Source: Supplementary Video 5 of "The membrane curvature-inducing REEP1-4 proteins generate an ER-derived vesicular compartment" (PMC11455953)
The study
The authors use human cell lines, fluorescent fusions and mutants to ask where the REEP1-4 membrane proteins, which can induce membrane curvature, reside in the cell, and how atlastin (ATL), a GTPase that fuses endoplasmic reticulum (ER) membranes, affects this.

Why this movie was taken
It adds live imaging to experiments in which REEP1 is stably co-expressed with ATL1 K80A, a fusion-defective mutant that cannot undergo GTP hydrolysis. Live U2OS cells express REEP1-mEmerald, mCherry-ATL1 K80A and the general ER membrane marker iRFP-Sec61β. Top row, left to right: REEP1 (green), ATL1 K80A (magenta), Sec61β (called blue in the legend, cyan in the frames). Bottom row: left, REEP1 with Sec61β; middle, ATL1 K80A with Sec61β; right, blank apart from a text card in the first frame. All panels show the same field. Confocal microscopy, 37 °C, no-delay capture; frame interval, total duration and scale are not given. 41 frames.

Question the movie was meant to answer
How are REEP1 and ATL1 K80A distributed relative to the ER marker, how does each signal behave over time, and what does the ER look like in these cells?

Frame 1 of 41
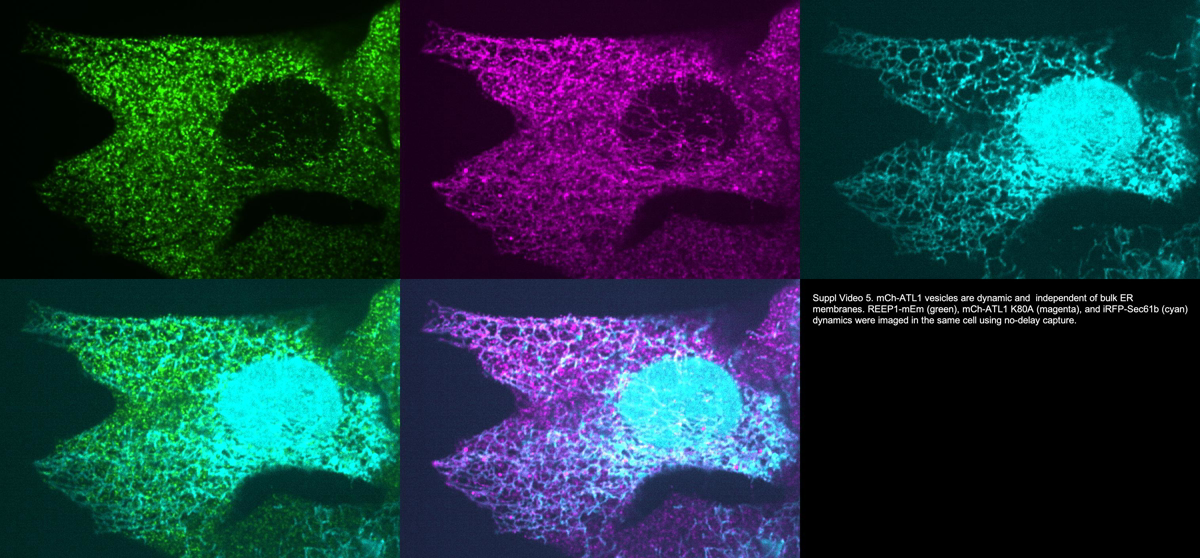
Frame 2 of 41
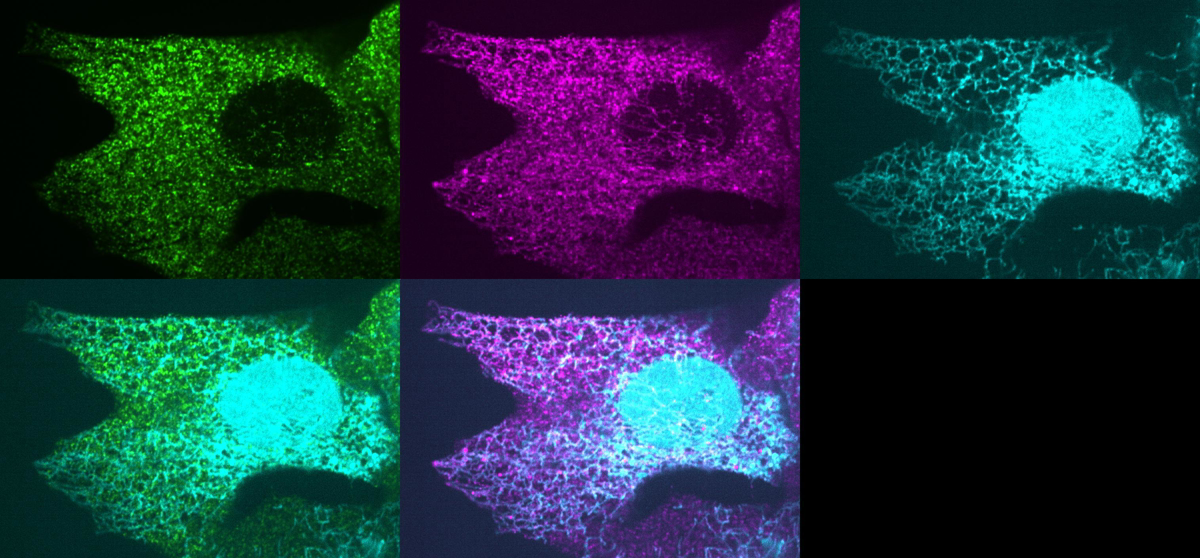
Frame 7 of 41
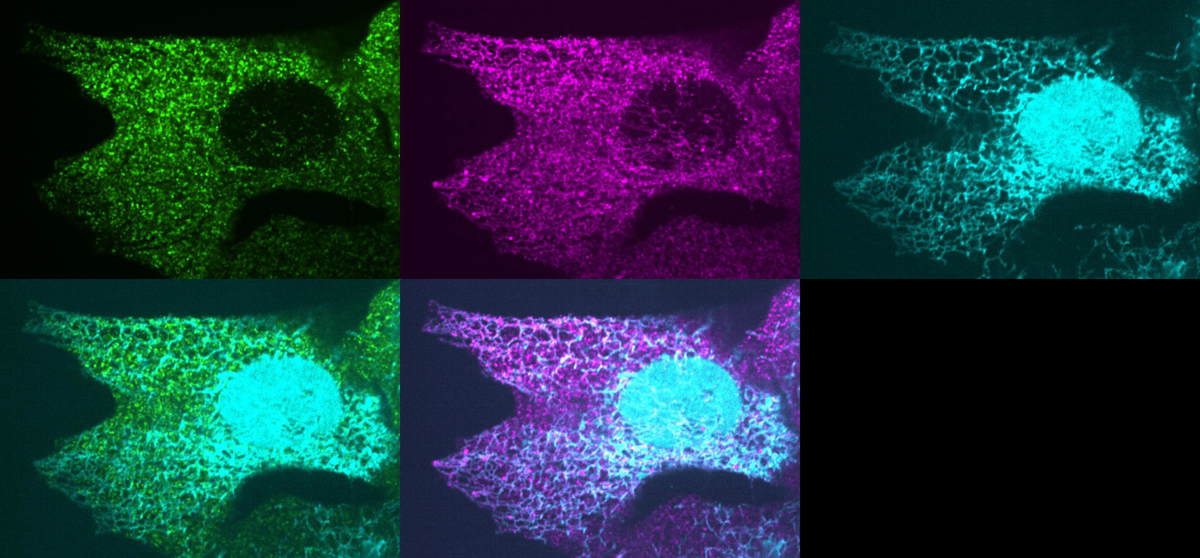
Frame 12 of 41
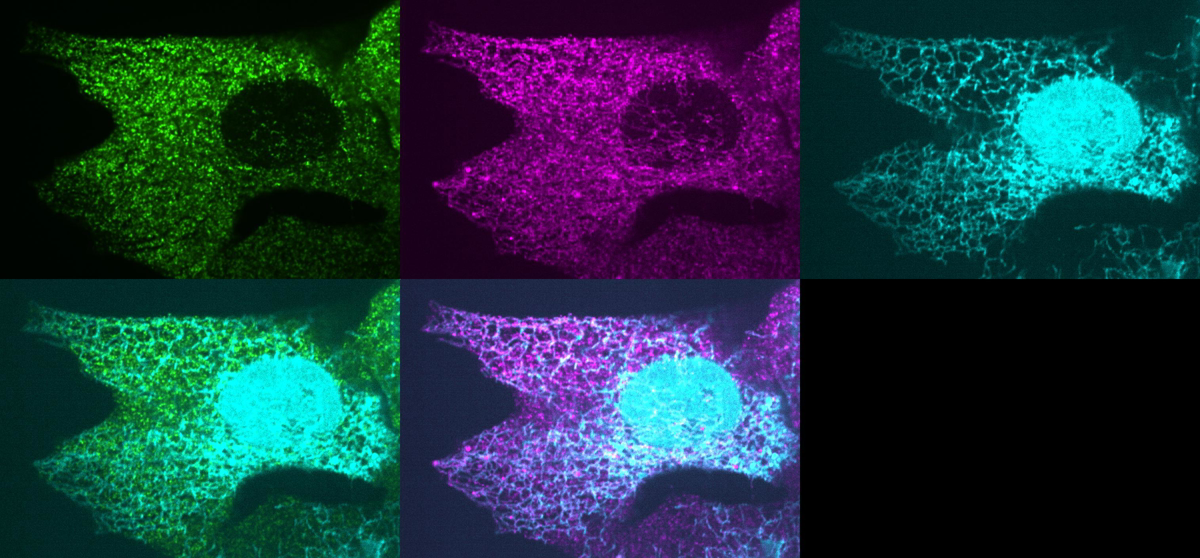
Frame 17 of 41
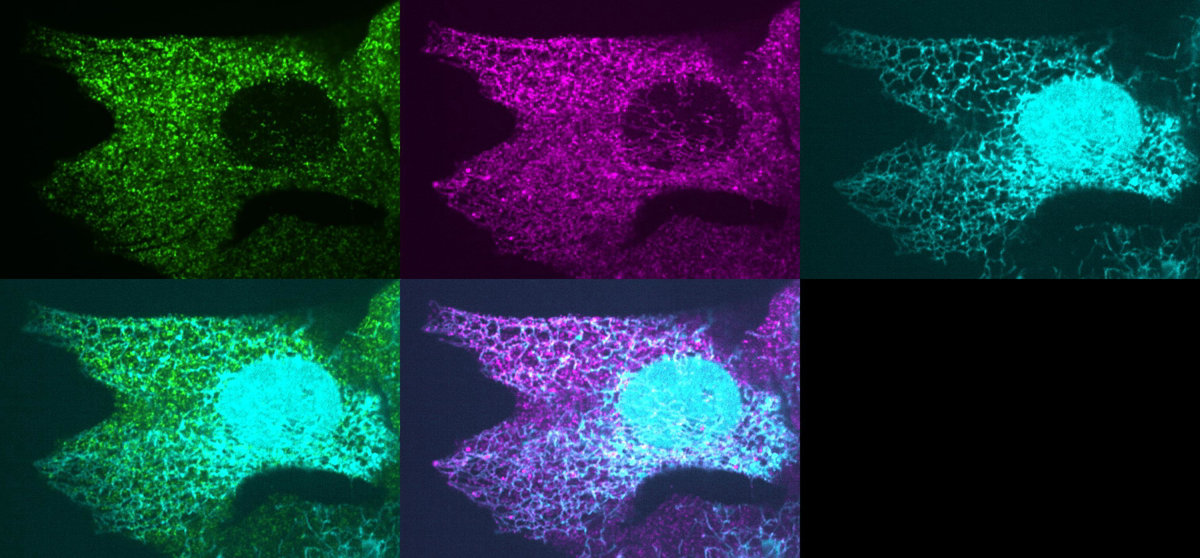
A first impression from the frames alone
A minor REEP1 pool stays on ATL1 K80A strands, often where strands meet. Seen: a few short REEP1 segments keep nearly the same place over the nucleus from first to last frame, on mutant-positive strands, while REEP1 in the open cytoplasm changes pattern each frame. Established: hairpin proteins of this family can bend membrane, and atlastins act at ER junctions. Inference: a small REEP1 pool may be retained on ER at junctions or strongly curved sites, which could be source sites for vesicles or places where REEP1 is trapped with the mutant. Saturated Sec61β prevents confirmation, and puncta slowed in a thin space remain possible.

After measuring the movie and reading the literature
A little REEP1 stays on atlastin-mutant strands at nucleus
In the one live cell filmed, ten short REEP1 patches over the nucleus keep their place while most REEP1 moves, and nine or ten of them lie on strands carrying the atlastin mutant, but no more often where strands meet than chance predicts.

Two tests this finding most needs cannot be run: no live nucleus with wild-type or no added ATL1 exists among the paper's movies, and the images cannot resolve single vesicles from tubule. The junction test could be run and came out against the claim.

Most REEP1 in these cells sits in small moving vesicles. The first reader noticed REEP1 segments over the nucleus that stay put, lie on strands of GTPase-dead atlastin, and often mark where strands meet. In this one cell the first two parts hold.

Ten of ten patches stand above background in at least 40 of 41 frames, and the two halves of the movie correlate at 0.89 over the nucleus. Registration is stable, REEP1 is unsaturated and no frames repeat. The patches are not frozen: one segment shortens from 11-15 to 7 pixels.

Nine or ten of ten lie on mutant strands, which cover 29-40% of the area. Ridge strength at patches is over four times the null, and over three times after subtracting 40% bleed-through, though two patches are then weak. REEP1 marks only 11% of strand length and the brightest mutant spot has none, so mutant abundance alone does not place REEP1.

They do not prefer junctions: three or four of nine or ten lie near a branch, as chance predicts (p 0.39-0.65). The sample excludes only strong enrichment.

Nor is the nucleus shown to be special. Persistent regions have similar density in cytoplasm, although they are less steady and the count lacks a chance baseline. Video 1, without added mutant, has 22 persistent REEP1 spots; nine of fifteen listed lie on bright Sec61β, four do not.

The best reading is REEP1 on ER tubules crossing the nuclear surface. Strands align with Sec61β ridges (r=0.50). Against it, Sec61β at the patches is no higher than average, one patch sits in a Sec61β hole, and the overall REEP1-Sec61β correlation changes with mask. Vesicles docked on strands therefore remain a serious rival, and nuclear-envelope folds a smaller one. Trapping by the mutant is untested.

The paper already says that a few REEP1 puncta stay attached to ER for minutes and may be budding intermediates. Supplementary Fig. 10b shows strands with faint REEP1 over one fixed K80A nucleus, without comment; Fig. 10a shows a similar reticulum with wild-type atlastin. What is left as new is small: an undescribed place for a known pool, in one live cell. Unsaturated super-resolution movies with wild-type, mutant and no added ATL1, with single-segment bleaching, would decide it.

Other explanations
1) Chains of vesicles docked on strands, or slowed in the thin space by the nucleus: about 20%. For: no Sec61β excess at patches, one in a Sec61β hole, lengths change. Against: elongated shapes follow strands; a thin space alone does not predict lying on strands. Not resolvable here.
2) REEP1 held specifically by GTPase-dead ATL1: about 15%, compatible with the above. For: REEP1 and ATL1 bind (Fig. 6a) and positions coincide. Against: mutant spots (307,121) and (303,140) have REEP1 of -1 and 5, 89% of strand length lacks it, and Video 1 has persistent REEP1 spots without added mutant. The decisive wild-type movie does not exist in the paper.
3) Junction, extreme-curvature or vesicle source sites: under 10%. Against: branch test negative at three thresholds; no release event was tested here. For: four patches are within 1.4 px of a branch at one threshold, as many as chance allows.
4) Nuclear-envelope grooves or invaginations: about 10-15% for the strands. For: they lie across a Sec61β-bright disc and are nearly static (A autocorrelation 0.82 at lag 40). Against: some appear to continue outward at the rim (visual only).
5) Artefact: under 3%. Drift, repeats, REEP1 saturation and bleed-through checked.

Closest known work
Nearest, opened: PMC11455953 (the source). Same protein, cells and lab; reports a few REEP1 puncta attached to ER for minutes and proposes budding. Left as new: only the description of steady, sometimes elongated REEP1 patches on K80A strands over one live nucleus.
PMC6588657 (opened by passages): ATL1 R77A and ATL3 cluster at ER junctions and restore lunapark there; different mutant, no REEP1 in the passages, and no junction enrichment here.
PMC11239909 (opened by passages): ER-nuclear envelope junctions by EM; suggests atlastins and lunapark might act there; no REEP1 in the passages found.
PMC2048824 (not opened, abstract opening): reticulon 4a at ER-outer nuclear membrane junctions in Xenopus.
PMC5587084 (not opened, abstract opening): atlastin needed for ER topology and inner nuclear membrane targeting.

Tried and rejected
Junction enrichment at three skeleton thresholds: negative. An earlier skeleton (59 px, 4 branches) was too sparse and also negative (p=0.37; 0.17 v 0.19 within 3 px); in it REEP1 was lower near branches (3.9 v 12.3). Bleed-through, drift, repeated frames and REEP1 saturation as causes: rejected. Nucleus-only persistence: not supported. REEP1-Sec61β overlap: r=-0.08 or +0.25 depending on mask, so weak. In Video 1, of the 15 persistent spots printed, 9 sit at ≥86th percentile of local Sec61β and 4 at ≤41st, so not all persistent spots are clearly on ER. Searches for REEP1 at the nuclear surface found nothing closer.

